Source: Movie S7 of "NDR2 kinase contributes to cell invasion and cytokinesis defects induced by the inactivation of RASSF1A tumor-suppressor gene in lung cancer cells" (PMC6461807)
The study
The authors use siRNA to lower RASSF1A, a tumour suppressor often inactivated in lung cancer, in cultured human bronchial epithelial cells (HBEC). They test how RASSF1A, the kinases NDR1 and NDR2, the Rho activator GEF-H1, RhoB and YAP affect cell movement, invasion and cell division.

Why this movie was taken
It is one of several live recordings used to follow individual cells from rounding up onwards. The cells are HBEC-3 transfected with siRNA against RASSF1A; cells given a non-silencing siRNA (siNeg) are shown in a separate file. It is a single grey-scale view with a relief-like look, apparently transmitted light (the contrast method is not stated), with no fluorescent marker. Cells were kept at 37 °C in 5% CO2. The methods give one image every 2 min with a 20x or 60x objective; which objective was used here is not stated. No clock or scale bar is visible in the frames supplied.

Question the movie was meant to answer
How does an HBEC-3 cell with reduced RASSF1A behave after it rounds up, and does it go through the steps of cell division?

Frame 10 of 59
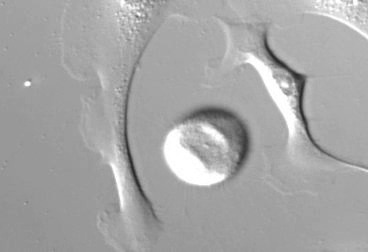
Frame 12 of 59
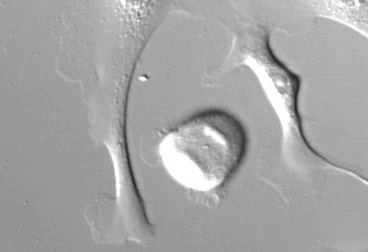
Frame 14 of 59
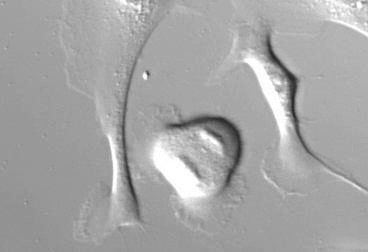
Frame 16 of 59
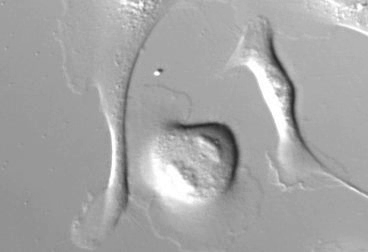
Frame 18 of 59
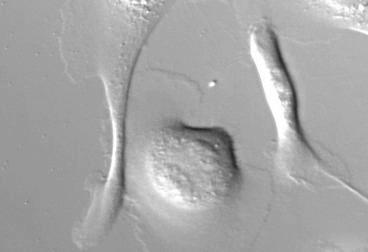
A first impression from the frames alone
The first protrusions erupt next to the expected division plane, where protrusion should be suppressed. Seen: in frame 12 small ruffled protrusions sit at two sites flanking the equator, slightly on the half facing the elongated neighbour. They become broad lamellae by frames 14-16, while the flank flattening does not deepen. Established: in other cells blebs and respreading favour the poles, and the centralspindlin component CYK4/MgcRacGAP restrains Rac signalling and adhesion at the equator. Inference: failure to silence Rac or adhesion near the equator could hold the flanks out and mechanically oppose the ring. This offers an alternative to low RhoA, with spreading as a possible cause of failure rather than only its result.

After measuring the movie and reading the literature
Undivided cell respreads from one half's shoulders
One lung-lining cell treated to lower RASSF1A separated its chromosomes but never pinched in two, and it flattened back onto the dish starting from two patches on one half, one near the expected cut line and one well away from it; why it failed is not shown.

What cannot be answered comes first. This is one cell with no marker for Rac, adhesion or Rho, no second cell that enters anaphase and fails to furrow, and no experiment blocking spreading. Whether protrusion caused the failure is untested.

What is seen: two chromatin plates separate, levelling off near 36-39 px by frames 11-14. No furrow forms, and the cell flattens as one. Two ruffles appear faintly in frame 11 and unmistakably in frame 12, more than ten times above the largest earlier fluctuation, with no drift, cut or refocus.

Their place is only partly as the reader wrote. The plates give an axis near 50/230 degrees, putting the equator at 140 and 320. In frame 12 the ruffles peak at 160 and 280 degrees, thus 20 and 40 degrees away, both on the south-west half. The equatorial points, the south-west pole and the north-east half are at baseline. One site is near the equator, and its faint start in frame 11 is within 10 degrees of it; the other is about midway to the pole. An axis 10 degrees lower would make both 30 degrees. The one-sided start survives every axis tried. By frames 14-15 lamellae reach both equatorial points.

The flank does not deepen. Width near the midplane fell about 9% by frame 11, then recovered as lamellae appeared, although the later outline includes lamella. This coincidence is the best evidence for the reader's idea, but relaxation of a weak cortex predicts it too. Chromosome separation was nearly complete with almost no ingression before strong ruffling.

In the two movies that can be judged, one siNeg and one siRASSF1A, membrane protrudes beside the furrow and the cells divide. Such protrusion is therefore not enough to stop division in those two cells. They show it with a furrow already present, so they do not test protrusion that comes first. Three other movies are uninformative.

The paper labels this movie 'never initiating cytokinesis' and counts the class in Fig. 6b. Figs 5, 7, S9, S10 and S12 concern fixed-cell staining, binucleation and abscission; none maps protrusion. Published work already states that Rac leaves the equator and that Rac or adhesion can oppose furrowing.

Best reading, about 70%: ordinary respreading at mitotic exit in a cell whose furrow failed, begun on the better-attached or lower half (inferred). What is left as new is a position in one cell.

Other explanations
1. Equatorial Rac or adhesion not silenced, so spreading opposes the ring (about 10%). For: NW site near the equator; narrowing reverses as spreading starts. Against: S site 40 deg away, equatorial bins at baseline in frame 12, almost no ingression before strong ruffling, and near-furrow protrusion in 2 of 2 judgeable dividing cells. Total Rac staining is unchanged in the paper, which does not test local activity. Causal test: not possible here.
2. Weak GEF-H1/Rho-pathway contractility causes both furrow failure and respreading (compatible with the best reading; no separate probability). For: the paper's fixed-cell data: binucleation rises with siGEF-H1 and falls with GEF-H1 overexpression. Against: total RhoA unchanged; untested in this cell.
3. Spindle tilt or uneven substrate contact sets the one-sided start (about 50% as a component; explains place, not failure). For: NE half at baseline at onset; asymmetric attachment and tilt are described in HeLa. Against: tilt cannot be measured in one focal plane.
4. Artefact of DIC shadow, debris or focus (under 3%). Against: z above 50, growth over frames, no cut; a separate debris particle lies away from both sites.

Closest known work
PMC6461807 (source, opened): same movie and outcome; protrusion position not described in what I read.
Nearest outside paper opened: PMC7705106 (passages): states that Rac is cleared from the equator and enriched where post-mitotic cells spread, and that dysregulated Rac blocks cytokinesis through Arp2/3 in echinoderm embryos and oocytes. Same idea as the reader's, with manipulations this movie lacks. 
PMC4949487 (opened, passages): HeLa focal adhesions under the furrow disappear before ingression, then spreading begins; adhesion changes furrow shape, daughter attachment and tilt. Those cells divide. 
PMC3763371 (opened, passages): Ect2 depletion fails cytokinesis; no protrusion map found. 
PMC3432774 (Bastos 2012): attempted, not available, known only by citation in PMC7705106. 
Left as new: only the protrusion position in this one failing RASSF1A-depleted cell; no mechanism.

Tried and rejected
A fixed-circle texture map merged the body edge with lamellae; replaced by an outline-following measure with leave-one-out controls. Outline moments were rejected as axis because of DIC halo; plate-ridge orientation was used as a check. Plate separation in frame 5 and after frame 14 jumps and was not used. Movies S6 and S8 were rejected as comparators. One script failed on an import.

